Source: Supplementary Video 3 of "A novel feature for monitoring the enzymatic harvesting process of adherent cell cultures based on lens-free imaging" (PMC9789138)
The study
The authors grow human periosteum-derived mesenchymal stem cells from seven donors in 6-well plates, add an enzymatic harvesting solution (TrypLE Express), film the cells with a lens-free microscope inside an incubator at 37 °C, and develop software to measure cell detachment from the images.

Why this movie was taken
It is a visual check of the software on one condition: donor 5, 7 days in culture, TrypLE diluted 5 times in PBS. There are no fluorescent markers. Three panels show the same field. Left: reconstructed phase image (comparable to phase contrast). Middle: reconstructed intensity image (comparable to bright-field), in which the software takes bright regions as a sign of detachment. Right: phase image overlaid with the software's masks, blue for regions classed as attached and green for regions classed as detached. Images were taken every 20 s over 20 min (60 frames). No clock or scale bar is shown.

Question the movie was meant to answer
How do the cells respond to the enzyme over time, and do the software's masks agree with what can be seen in the raw images?

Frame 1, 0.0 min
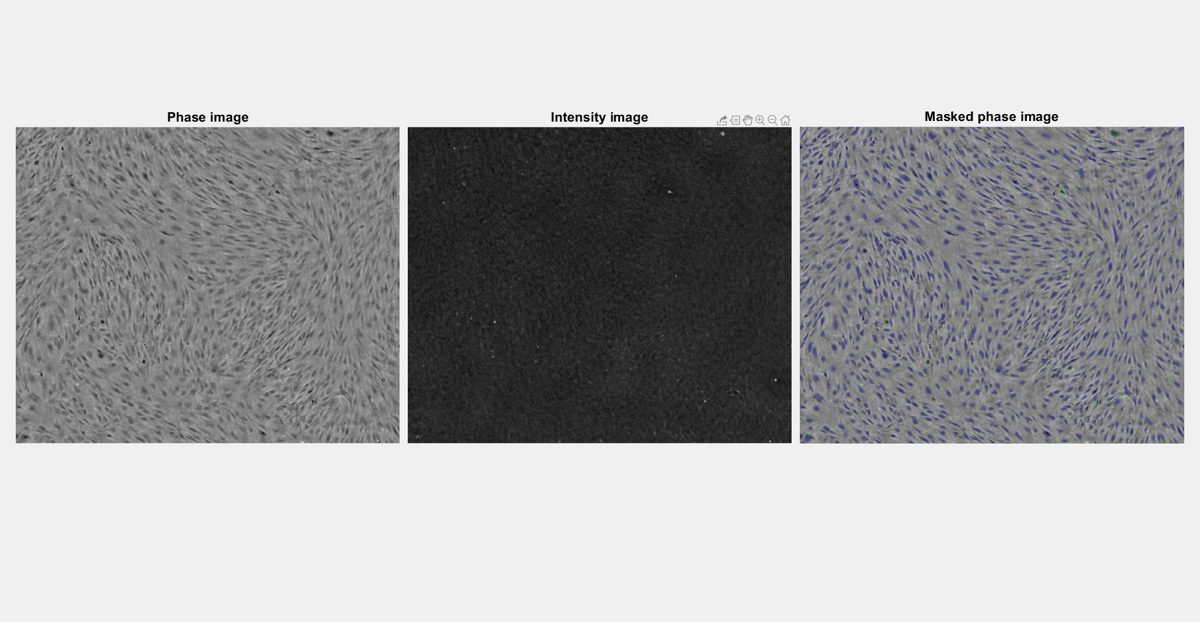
The mesenchymal stem cells form a nearly confluent, firmly attached sheet after 7 days in culture. Cells like these hold on to the plastic through integrins, which bind matrix proteins at focal adhesions and connect inside to contractile actin bundles, while cadherins link neighbours. A spread cell is therefore under tension, pulling against its anchors. TrypLE, a trypsin-like protease, cuts proteins after lysine and arginine, so it should sever matrix and surface adhesion proteins. If the PBS diluent lacks calcium and magnesium, as is usual for this use, it would further weaken cadherins and integrins. Cortical tension should then pull the cells round, and the thicker, rounded bodies would focus light, which is why the software reads bright intensity as detachment.

At this first time point the enzyme has had no visible effect. The cells are long spindles aligned with their neighbours in sweeping domains, an order that crowded fibroblast-like cells typically adopt, and the intensity image is almost uniformly dark. Its few bright specks are probably debris, dead cells or the odd rounded, possibly dividing, cell. The masks agree: nearly every marked cell body is classed as attached, with only isolated detached spots. The mask covers the thick cell bodies, not the thin spread margins, so early edge retraction could escape it.

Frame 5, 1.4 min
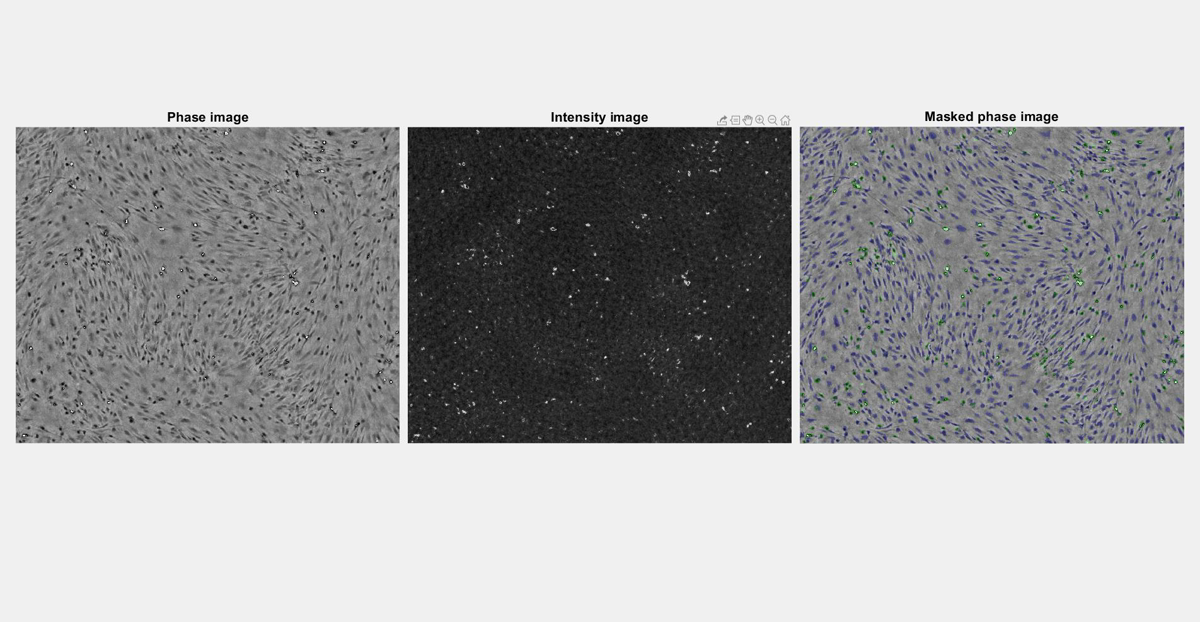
The whole sheet is tightening, and its first cells are losing their hold and rounding up after a short lag. Little changes for about 40 s; then bodies across the field turn darker and sharper in phase from 1.0 min, before most of them brighten. Cells are therefore probably drawing in their thin margins and thickening as adhesions fail. The bright cells rise from fewer than ten to a few tens at 1.0 min and about 150 at 1.4 min. Trypsin-treated fibroblasts on soft gels likewise retract along a sigmoidal course lasting tens of seconds (PMC4157833). Such a curve fits protease cuts that accumulate unseen until too few anchors resist actomyosin tension, each loss loading the others. Slow arrival of enzyme at the cells could also contribute to the lag.

The responders are scattered, some in small clusters, while most neighbours remain aligned spindles. Cells therefore differ in how soon they yield, perhaps through matrix, adhesion strength or contractility.

The detached mask, now about 11% of marked cell area, matches the bright, compact cells. It does not register the general retraction, and its cells may still be tethered to the plastic.

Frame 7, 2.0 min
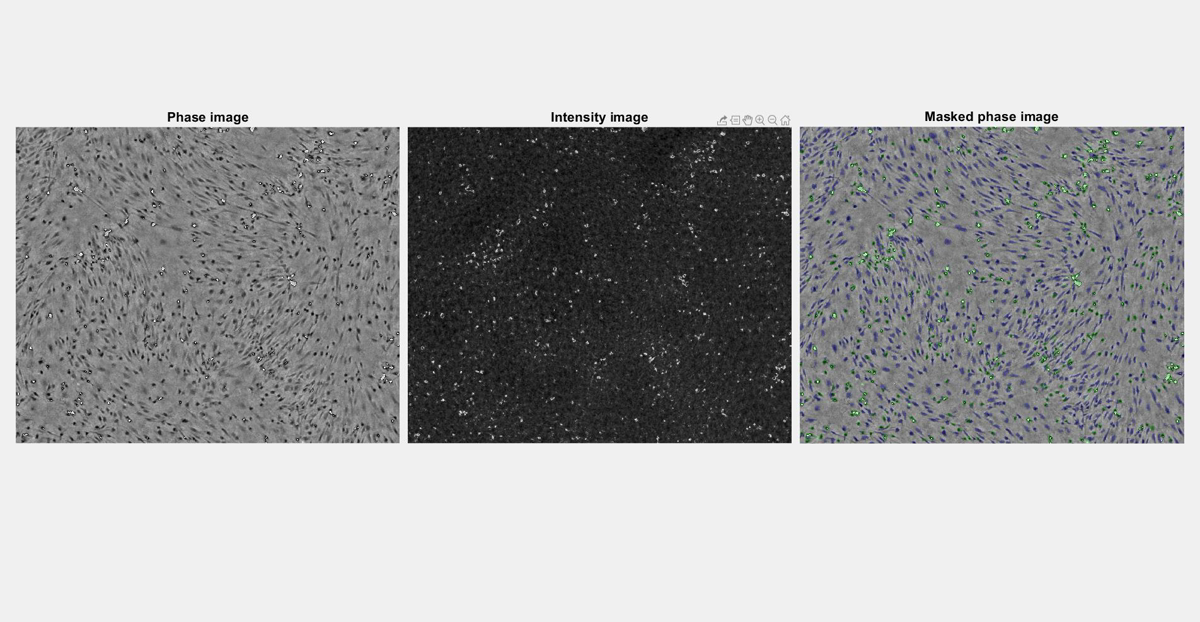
The sheet is pulling itself apart: as cells round, they are drawn together into clumps while the sparse areas beside them widen into gaps. Movement is fastest between 1.4 and 2.0 min, and cells converge on the patches of bright, compact bodies, two in the upper half of the field and one at the lower right edge. A few taut strands still span the gaps. Cells therefore seem to pull on one another, through surviving contacts or shared matrix, while their grip on the plastic fails.

Rounding spreads locally as well: spread cells with rounded neighbours at 1.4 min are more likely to round by 2.0 min. A contracting cell may tug its neighbours loose or expose their margins to protease, although locally weaker matrix or uneven enzyme mixing could give the same pattern. Isolated cells rounding elsewhere show that a yielding neighbour is not required.

The detached share of marked cell area has doubled to about 22%, following the bright bodies. Most cells remain attached spindles. The clumps stay in the field, so they are probably still tethered or resting on the plastic.

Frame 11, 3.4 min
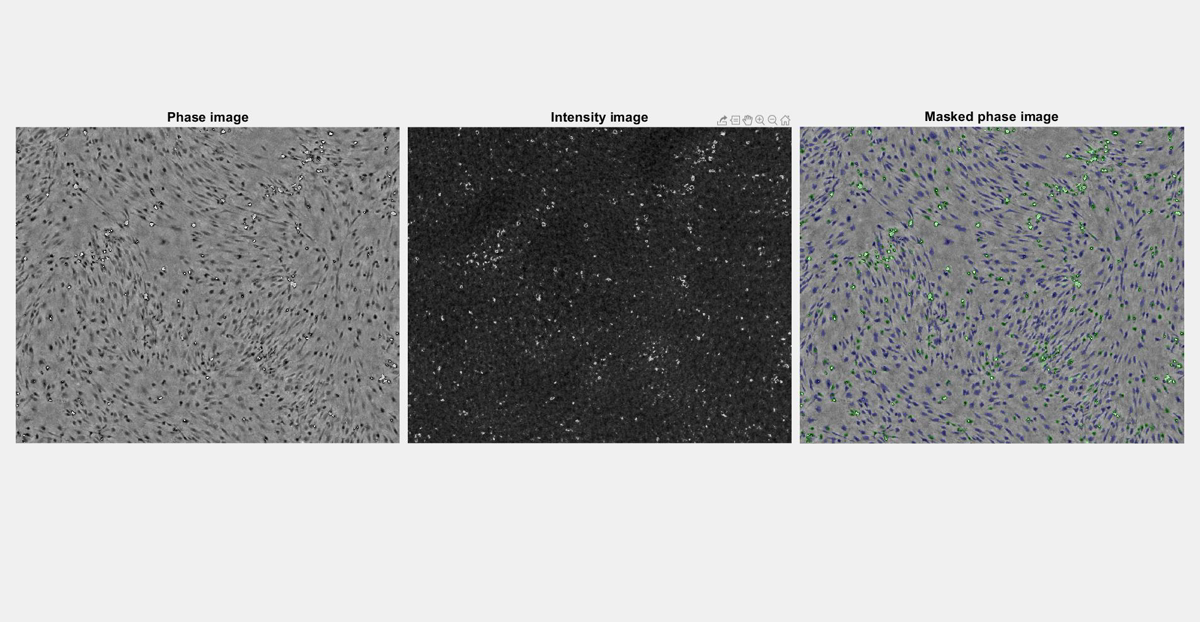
The first wave of rounding has stalled and slightly reversed. The patches keep nearly the same outlines, but the detached share of marked cell area peaks near 22% at 2.0–2.4 min and slips to about 19% by 3.4 min. The pull between cells has also died down. The early responders were probably a weakly anchored subset, or sat on weaker matrix, and neighbour effects carried no further; the remaining cells probably still have enough anchors to resist their own tension.

The loss is concentrated in the lower left, where small compact cells have lost their bright centres while the upper half is nearly unchanged. Some of these bodies also look paler and broader in phase, so partial relaxation after the first contraction is a real possibility. New attachment in protease is less likely, and a slight change of focus in that region cannot be excluded. The study's undiluted wells show a similar early dip. Mask reversals therefore need not mean reattachment.

Many patch cells show a ring-like outline, consistent with more spherical bodies, and keep their positions, so lift-off is not visible.

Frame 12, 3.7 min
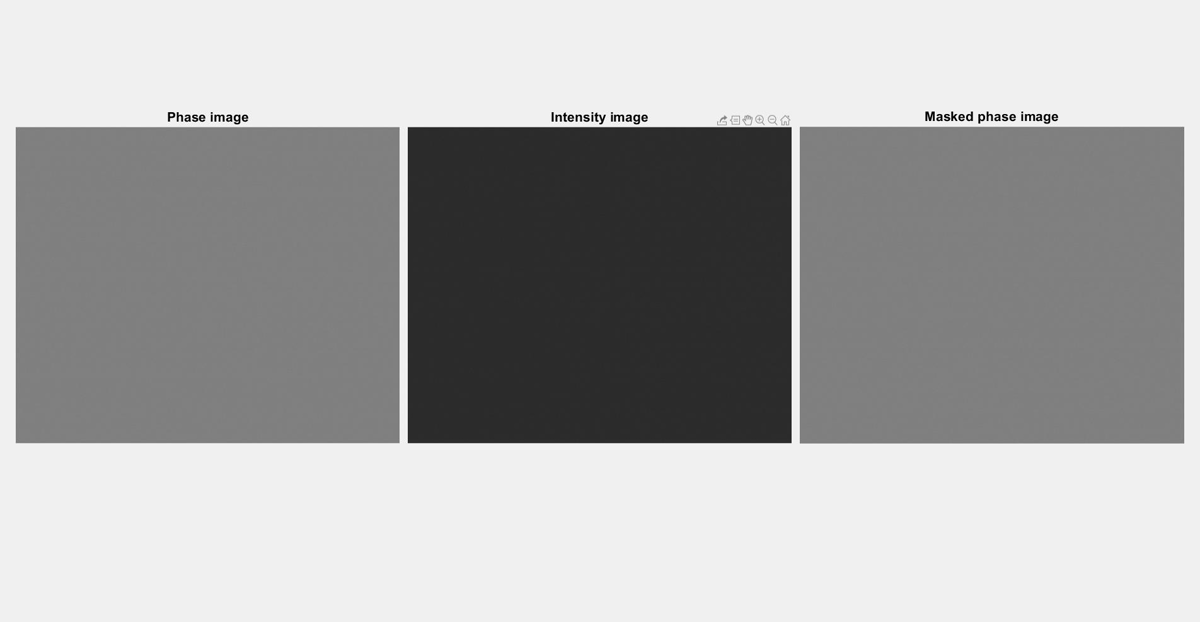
The cells cannot be read at this time point: all three panels are blank, most likely from a failed acquisition or reconstruction, so this is not a detachment event. Twenty seconds earlier most cells were still aligned, anchored spindles. Even if every cell had let go at once, the rounded bodies would still be in the medium and refract light, and at least some should show up. The loss of even the fine background texture also points to missing data.

The protease is presumably still cutting adhesion proteins, but this frame neither supports nor weakens the idea that rounding has stalled. The masks are empty too, with no cells classed as attached or detached, so this point should be left out of any detachment curve. The next readable frame will matter: if the rounded groups keep their places, they were probably undisturbed during the gap.

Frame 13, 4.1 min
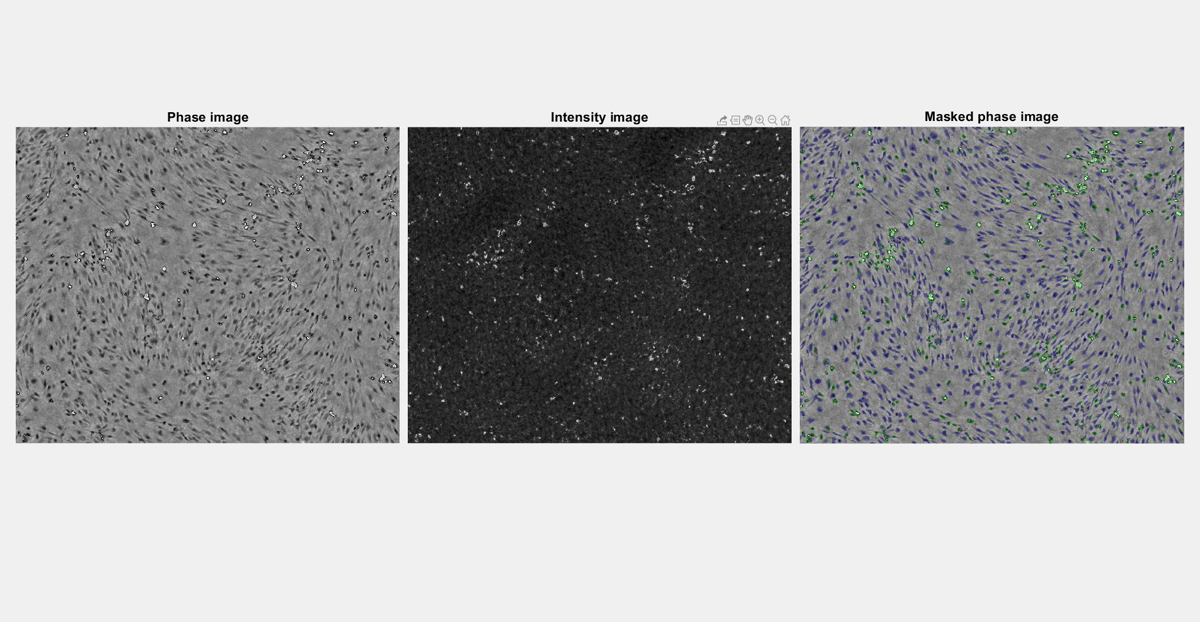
The sheet is still largely holding on, and its return with the same arrangement confirms that the blank time point was missing data. The two upper patches and the small group at the lower right edge still hold compact, often ring-shaped cells in the places they occupied before the gap. They were therefore not swept away, and are probably either still tethered by a few uncut adhesions or simply resting on the plastic.

Most neighbours remain aligned spindles classed as attached, so their surviving integrin anchors still resist contraction, although many bodies look short and dark, consistent with partial retraction. The loose cluster of small bright cells toward the lower right also belongs to the first wave: it was already present before the gap, and most bright cells of 3.4 min are bright again in place. No new group of rounding cells has appeared.

The detached mask again follows the bright, compact cells at slightly under 19% of marked cell area. The plateau continues, with no sign of a second wave.

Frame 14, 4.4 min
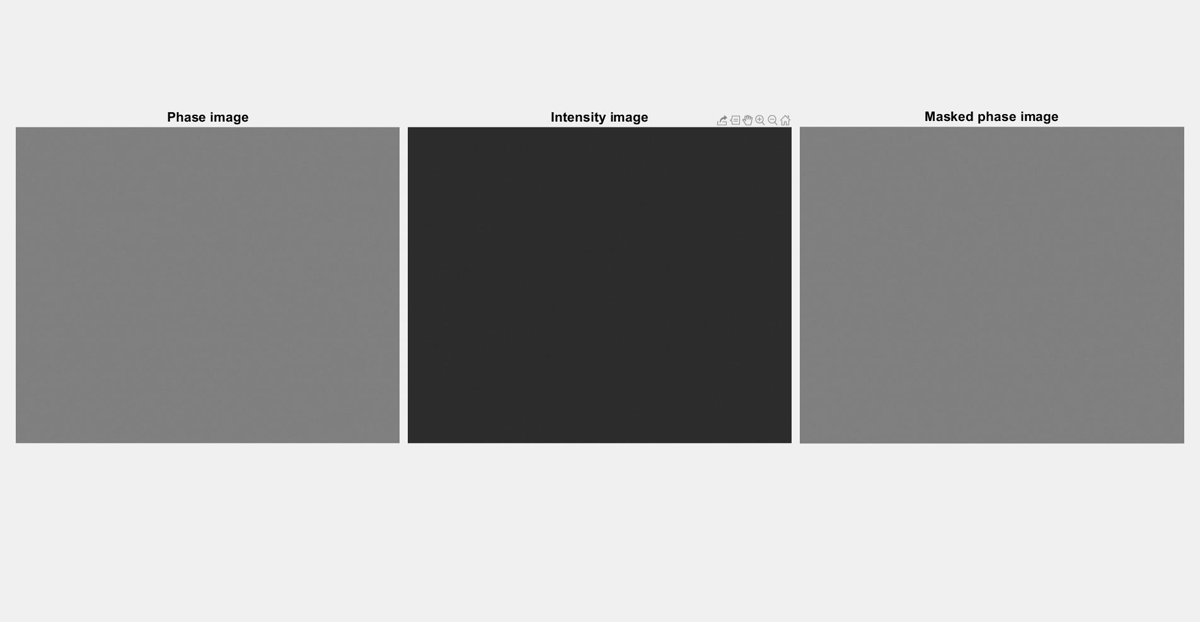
The cells are again unreadable at this time point: phase, intensity and masks have all lost their content, just as at 3.7 min. The same explanation, a failed acquisition or reconstruction, is now stronger, because the sheet came back in place after that first gap, and a population that was mostly anchored spindles at 4.1 min could not plausibly vanish without leaving rounded, refracting bodies behind.

Underneath, the protease is presumably still cutting matrix and adhesion proteins, and the spindles' remaining anchors are probably still thinning out against their actomyosin tension, but nothing here shows it. The open question is how long the stall seen from 2.4 to 4.1 min will last. The empty masks mean no data rather than zero detachment, so this point too should be left out of any detachment curve.

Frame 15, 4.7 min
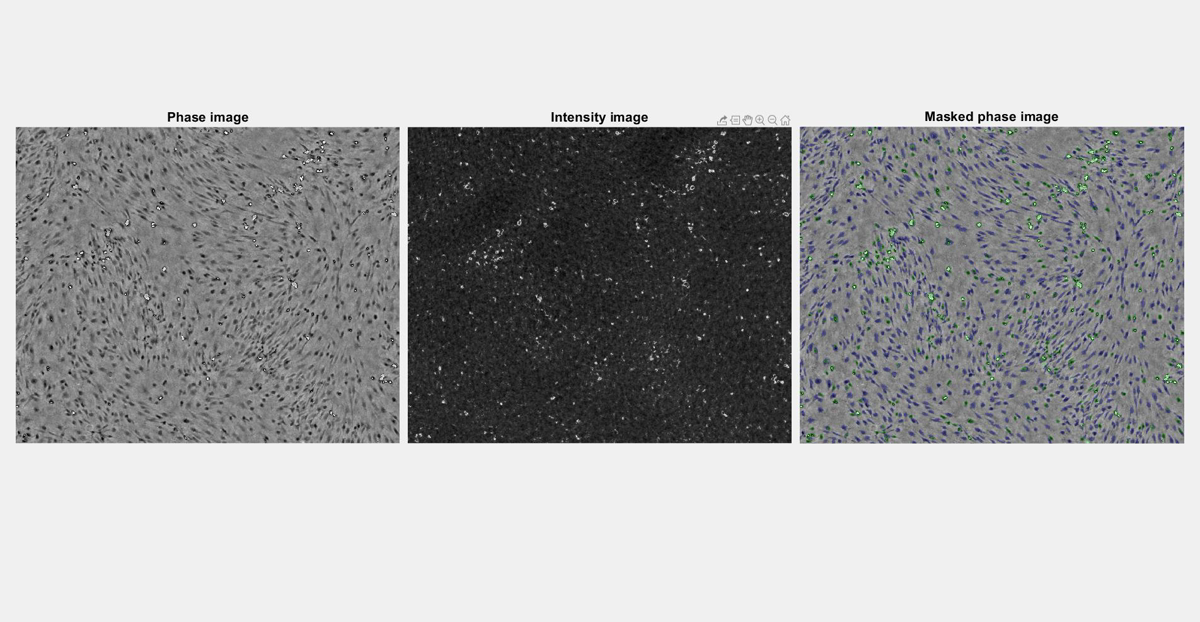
The sheet is still mostly anchored, and the cells reappear in the same arrangement, so the second blank was also missing data. Most bodies are still aligned spindles classed as attached, and the early patches keep their compact, often ring-shaped cells in place. Dilute protease has therefore not yet cut enough anchors to release the majority.

Rounding is at a standstill. About 19% of marked cell area is classed as detached, as at 4.1 min, with no net gain in bright cells, and the lower half has, if anything, fewer than before the first gap. The loose cluster there persists as a remnant of the first wave, without recruiting others. The cells that yielded within two minutes were probably those nearest their limit, and cutting must now bring the rest to theirs, which is hidden from view.

Several cells marked detached are still small and dark in phase, unlike the bright early responders. They may be partly retracted and tethered, so here the mask probably reports thickening rather than release.

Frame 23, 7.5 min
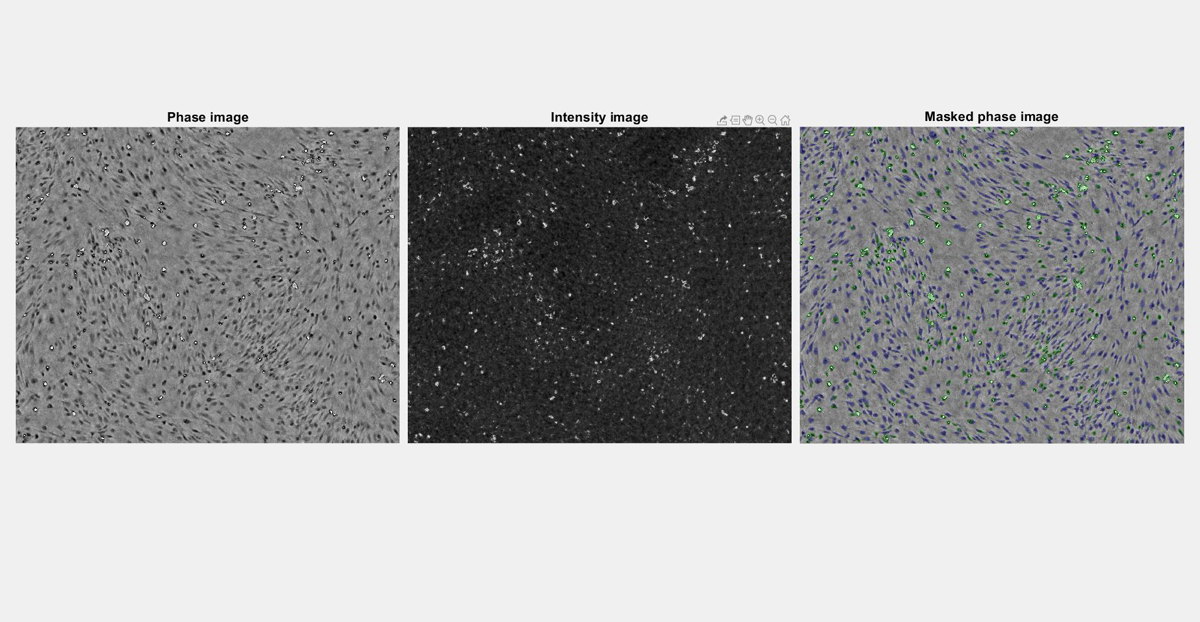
The stall ends in this interval, and a slower release begins. Until about 6 min nothing is gained; the detached share even touches 18% at 5.4 min. From then on single cells become compact and bright one after another, and by 7.5 min the share is back to the first-wave peak of about 22%, with roughly a fifth more bright cells than at 4.7 min. The gain is mainly in the upper left and left of the field; the right and the lower half change little.

The rise is near 3 percentage points per minute, far below the first wave, and the new cells show no clear preference for rounded neighbours. Mechanical spread between cells is therefore not evident now, and each cell probably yields when its own anchors run low. The resistant majority may have more adhesions, or matrix that dilute enzyme cuts slowly; intact collagen triple helices, for instance, resist trypsin (PMC10191275).

The patches and the loose lower cluster stay in place, having shifted at most about a cell length, so rounding has not led to visible lift-off.

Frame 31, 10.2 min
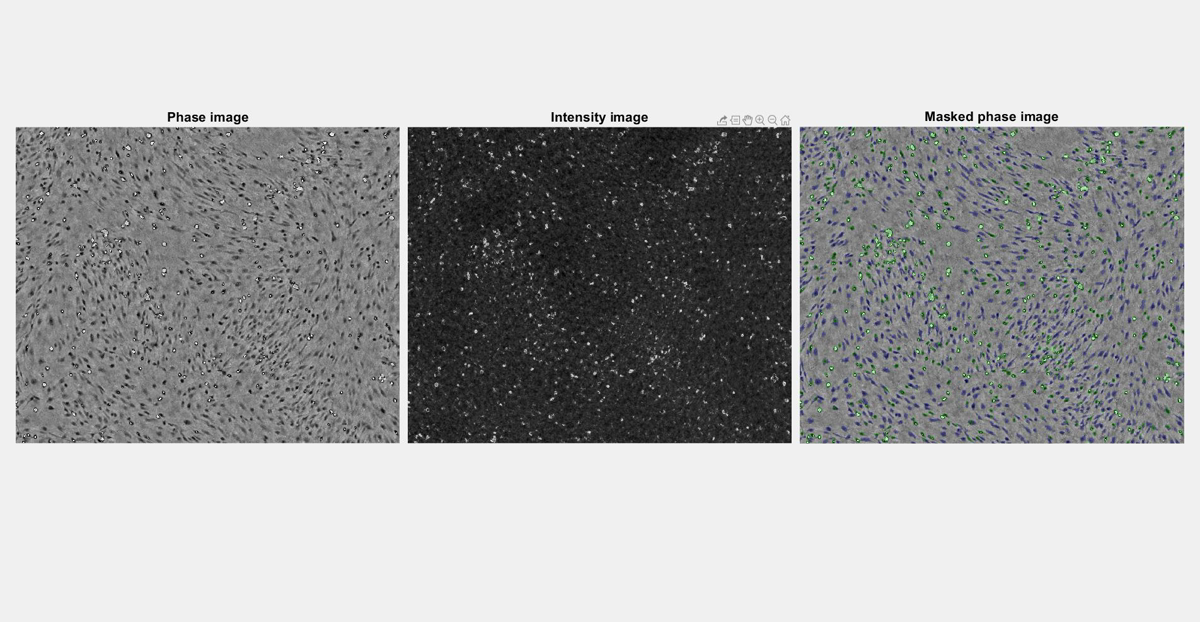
The remaining cells keep yielding, gradually and steadily, unlike the abrupt, patchy first wave. Between 7.5 and 10.2 min the number of bright, compact cells grows by nearly a third and the detached share rises from about 22% to 31%, still near 3 percentage points per minute. This fits a broad spread of anchor strengths: as dilute protease keeps cutting, one cell after another probably falls below the adhesion needed to resist its own contraction.

The left half leads, above all the upper left, and the left-hand early patch fills in; the lower half gains as well, and the right lags. Matrix, cell packing or enzyme delivery could cause this bias. Cells beside rounded ones are no more likely to follow than others, and no front sweeps outward. Many cells still classed as attached look shorter, and the fine streaks between bodies are fainter, suggesting that thin processes are retracting before the bodies round.

The detached mask grows with these bright cells, but includes many that are small and dark in phase, probably only partly rounded. Rounded groups stay in place, so lift-off remains unproven.

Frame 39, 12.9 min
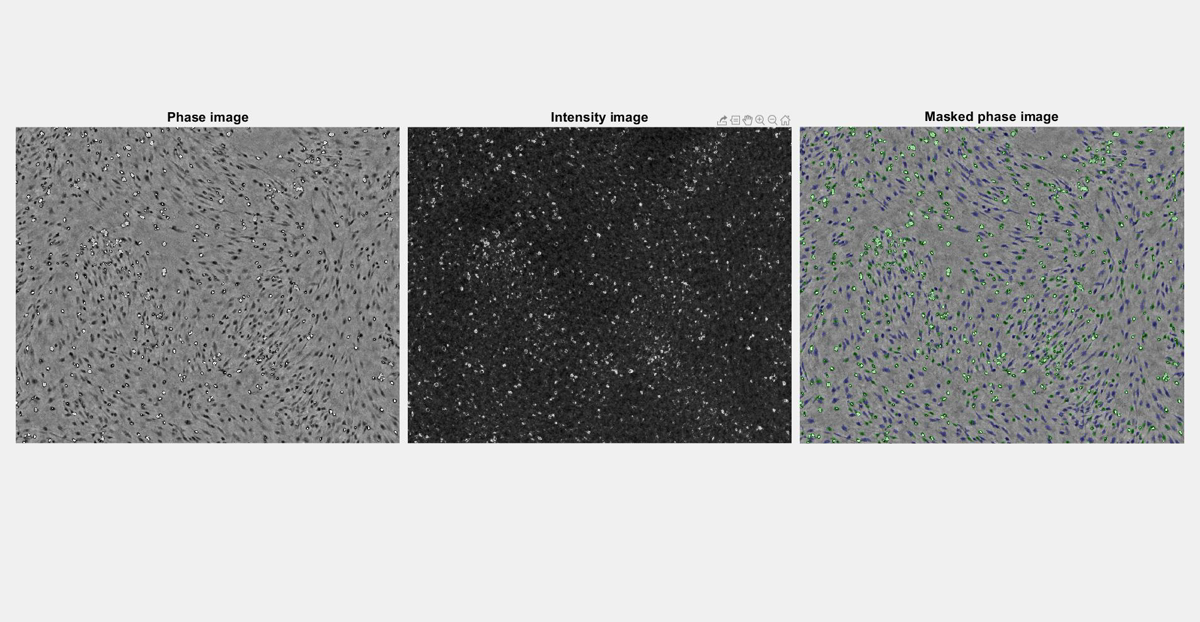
The sheet continues to let go cell by cell, as fast as in the previous interval. Between 10.2 and 12.9 min the detached share climbs from about 31% to 40%, again near 3 percentage points per minute, and bright cells increase by about a fifth. Release now extends over the whole field: the lower half catches up with the upper, and the right side gains almost as much as the left while staying slightly behind. Many long, aligned spindles still hold, notably in the upper middle and on the right.

A nearly constant rate over about five minutes suggests that many cells have similar reserves, each rounding once protease has thinned its anchors enough for contraction to win. Denser matrix, stronger adhesions or uneven enzyme could explain the lag on the right; the movie cannot separate these.

The clustering of rounded cells is fading as scattered sites fill in, so the early patches now stand out less. The detached mask follows this gain, but with no clear drifting of rounded cells, it still shows loss of spreading rather than lift-off.

